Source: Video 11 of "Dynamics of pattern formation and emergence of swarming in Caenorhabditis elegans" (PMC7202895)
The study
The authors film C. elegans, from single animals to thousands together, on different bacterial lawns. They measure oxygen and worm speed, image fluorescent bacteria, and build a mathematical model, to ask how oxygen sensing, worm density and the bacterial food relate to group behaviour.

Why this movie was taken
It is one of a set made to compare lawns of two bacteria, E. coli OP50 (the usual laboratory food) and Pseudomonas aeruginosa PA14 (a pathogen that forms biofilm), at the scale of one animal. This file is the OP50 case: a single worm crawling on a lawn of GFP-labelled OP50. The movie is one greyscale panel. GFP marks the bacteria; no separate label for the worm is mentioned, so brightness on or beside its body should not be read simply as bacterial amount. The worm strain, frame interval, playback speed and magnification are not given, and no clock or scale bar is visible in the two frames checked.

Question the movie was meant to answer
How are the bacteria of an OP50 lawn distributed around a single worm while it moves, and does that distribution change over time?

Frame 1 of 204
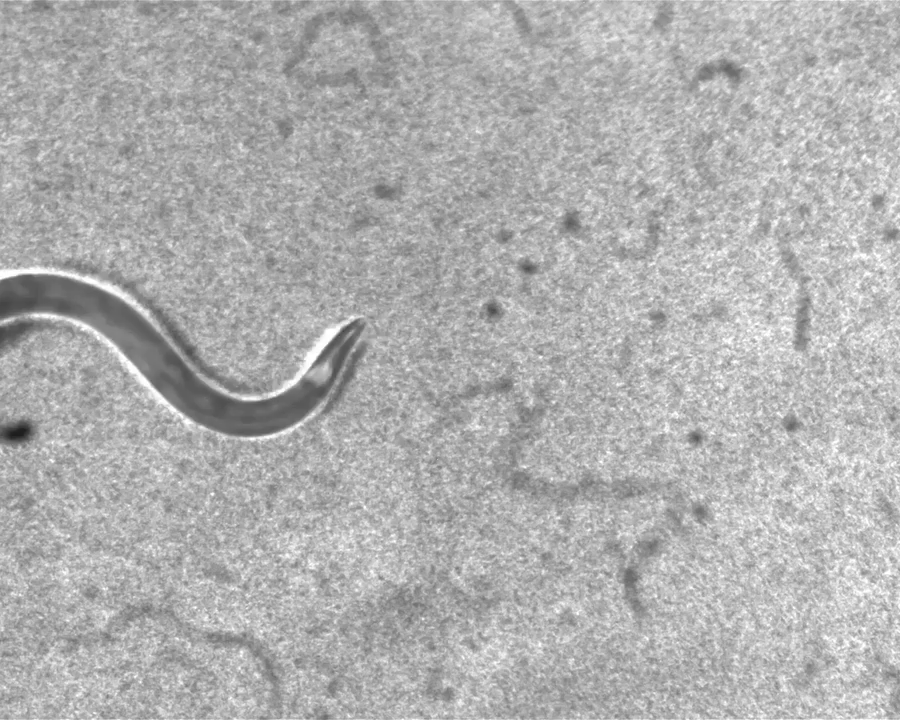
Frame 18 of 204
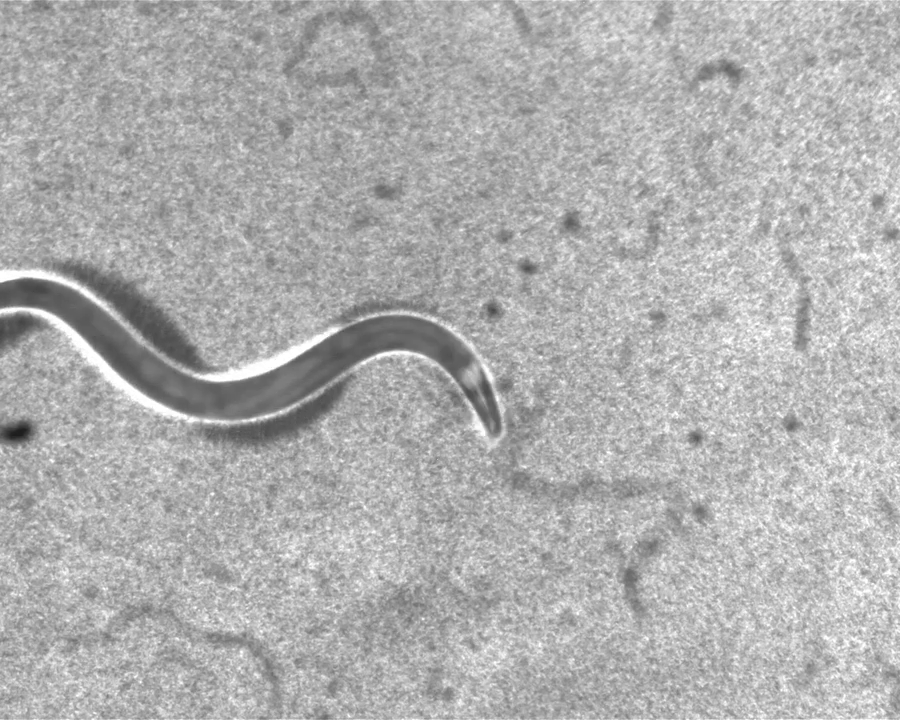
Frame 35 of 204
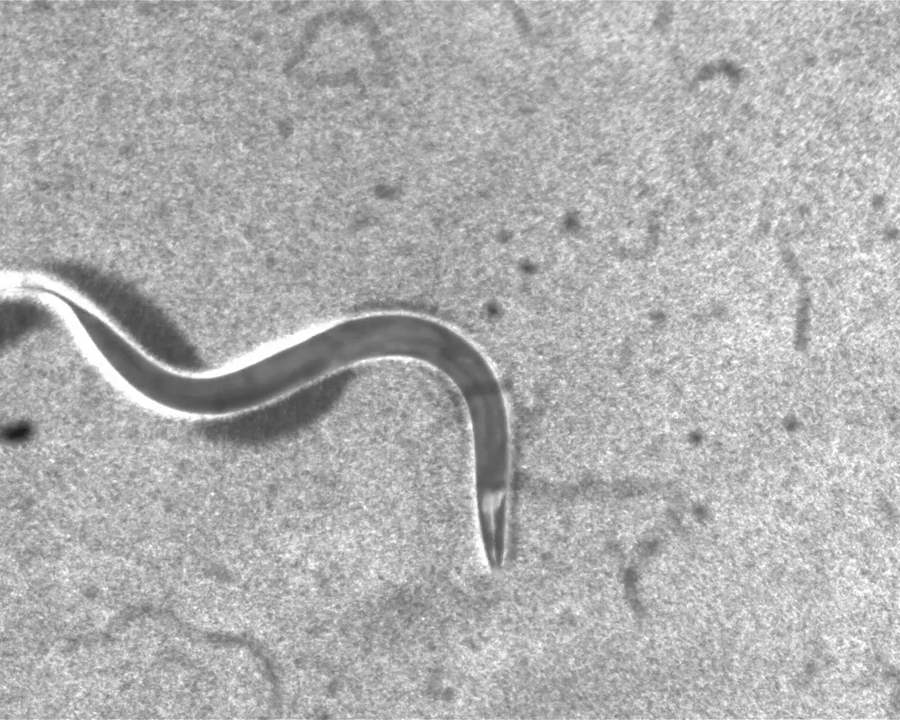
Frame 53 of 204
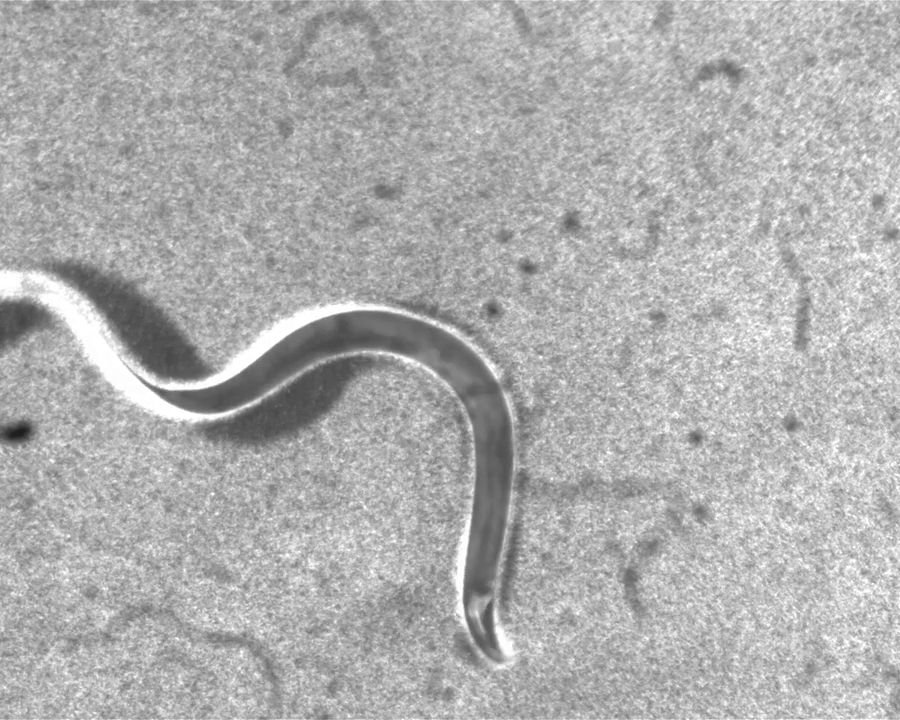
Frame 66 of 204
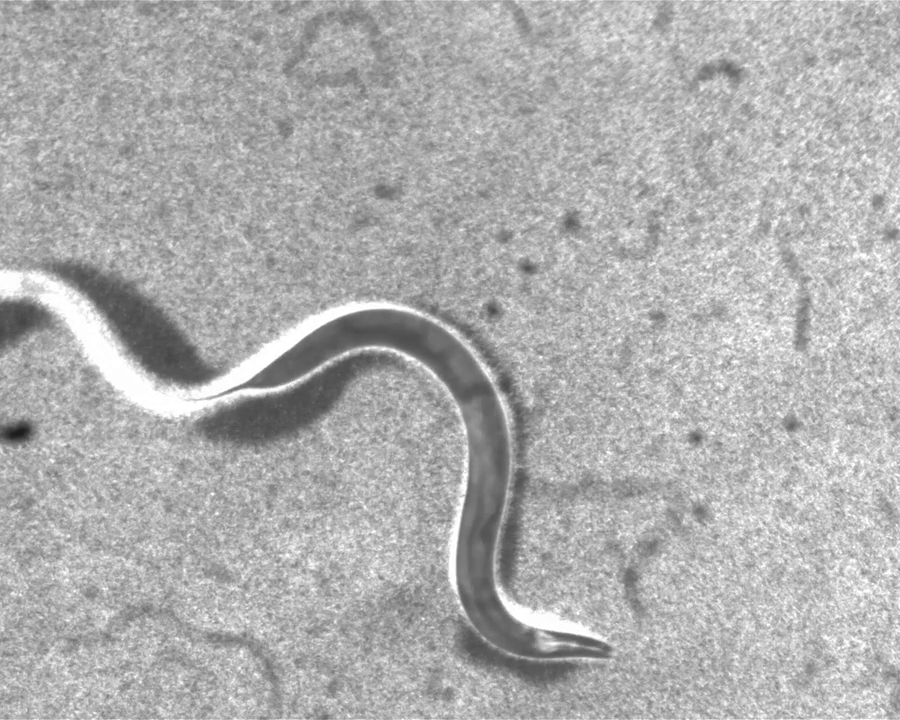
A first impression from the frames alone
OP50 thins in a strip the body has not swept, as if drawn toward the worm. Seen: a narrow low-GFP strip with streaks pointing at the worm opens outside the bend, beyond the rim, while the adjacent body edge is nearly still. Ploughing cannot thin lawn that the body never crossed, and feeding happens only at the mouth. Inference: the water meniscus clinging to the body draws bacteria inward by capillarity. A worm would then gather food from a zone wider than its body, a mechanism the background does not mention.

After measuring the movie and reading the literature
Crawling worm pulls in bacteria beside its body
As one worm crawls over an E. coli lawn, the bacteria in a narrow strip just outside its body slide a few pixels toward it, so that lawn the body never crossed becomes thinner; whether water surface tension or sideways drag by the body causes this is not settled.

The force that draws the bacteria could not be tested: the film shows no meniscus or water height, and this is one worm on one OP50 lawn. What can be tested is whether lawn outside the body's path thins, and whether its bacteria move inward.

It thins. At the main bend the strip just beyond the bright rim falls to 0.84 of its start by frame 12 and 0.71 by frame 24, while lawn farther out changes by 0.2% at most. Three of six strips measured were never crossed by body or rim during the film and stay at 0.63-0.68 after the worm has gone, so they are not shadows. The other three were touched by the rim or its glow at some time.

The bacteria move. Lawn texture shifts toward the body at four of four sites in this movie, by one to three pixels near the rim, fading to nothing within about 20 px; darkening a still image gives zero.

The cause is mixed. At two of two sites where the body edge was advancing on the strip, the texture still moved 1.0-1.5 px toward it, and at a third, with the edge still, 1.0 px. Neither ploughing nor following a retreating body explains that; an inflow into a meniscus would. Yet the larger shifts come when the body backs off: at the main bend 0.83 px during retreat against 0.58 px before it. Strip and edge motion correlate at 0.46 and 0.70, the mean shift in non-retreating intervals there is only 0.04 px inward and later 0.13 px outward, and one strip partly refills when the rim returns. So a joined wet mound that the body drags explains much of it. The first reader's purely capillary account is too simple; a draw plus drag fits best.

PA14 gives a weak contrast. One strip at the lawn edge dims, but mostly as that body retreats. At the biofilm centre four of four lines stay within 2-3% while the worm is there, and one dips 10% as the tail leaves. Texture in both PA14 movies was too poor to track.

The paper, the nearest I opened, already says worms concentrate OP50, cites this movie, and suggests a capillary meniscus for aggregates. None of the seven figures viewed shows the strip. Ten searches found no report, though two cited physics papers were not available to read. What remains new is a measurement: inward movement of bacteria from outside the worm's track, and how far it reaches.

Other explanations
1. Drag by sideways slip of the attached mound: for, edge correlation, retreat-linked steps, refilling at F, strips D and E and much of the PA14 edge strip forming during retreat; against as sole cause, inward motion at B and C during approach and F at rest. As main driver 0.4. Shear from forward sliding of the body could also pull the layer and was not separated. 2. Optical shadow or meniscus lensing: strips persist after the worm leaves and texture moves; 0.03, though part of the rim brightness may be optical. 3. Earlier sweep: B, C, D clean in the film; line A later touched by rim (1.17 at f61), so only its early frames count; 0.04. 4. Eating: mouth not at the strip, and trail gain (saturated lower bound) is 1973 of 2348 lost on A, 2232 of 2438 on B; 0.02. 5. Bleaching, drift, compression: far lawn unchanged; 0.02. 6. Change of film height dimming the signal without loss of bacteria: possible in part, 0.05.

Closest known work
Nearest opened: PMC7202895 itself, with the same movie, accumulation and capillary suggestion. Left as new: measured inward shift and thinning of lawn outside the body track, its reach of under 20 px, and its behaviour with approach and retreat. PMC12665682 (opened at search words): review describing Sugi 2019, where surface tension of water attracts worms to each other; not bacteria, and Sugi was not opened. PMC6522220 (opened at search words): aggregation and food depletion by feeding; no capillary passage found. PMC13518797 (opened): no match for capillary or meniscus. Rabets 2014 and Gart 2011 not found in the searches and not read.

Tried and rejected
An automated swept/unswept map fails where the rim is dim; its areas were not used. First radial correlation gave shifts of the same sign but was biased by the brightness gradient and was replaced by angular filtering with null and control. Rim gain does not balance strip loss while the worm is present (72 against 499 at f24); bacteria under the body are hidden, so no balance is claimed then. PA14 body-mask profile mixes rim and lawn. Edge detection on C is wrong at f19, 21, 32; those frames were left out. PA14 texture tracking failed, so the PA14 contrast rests on brightness alone. B at 42 px during retreat has a poor direct match (r 0.40).

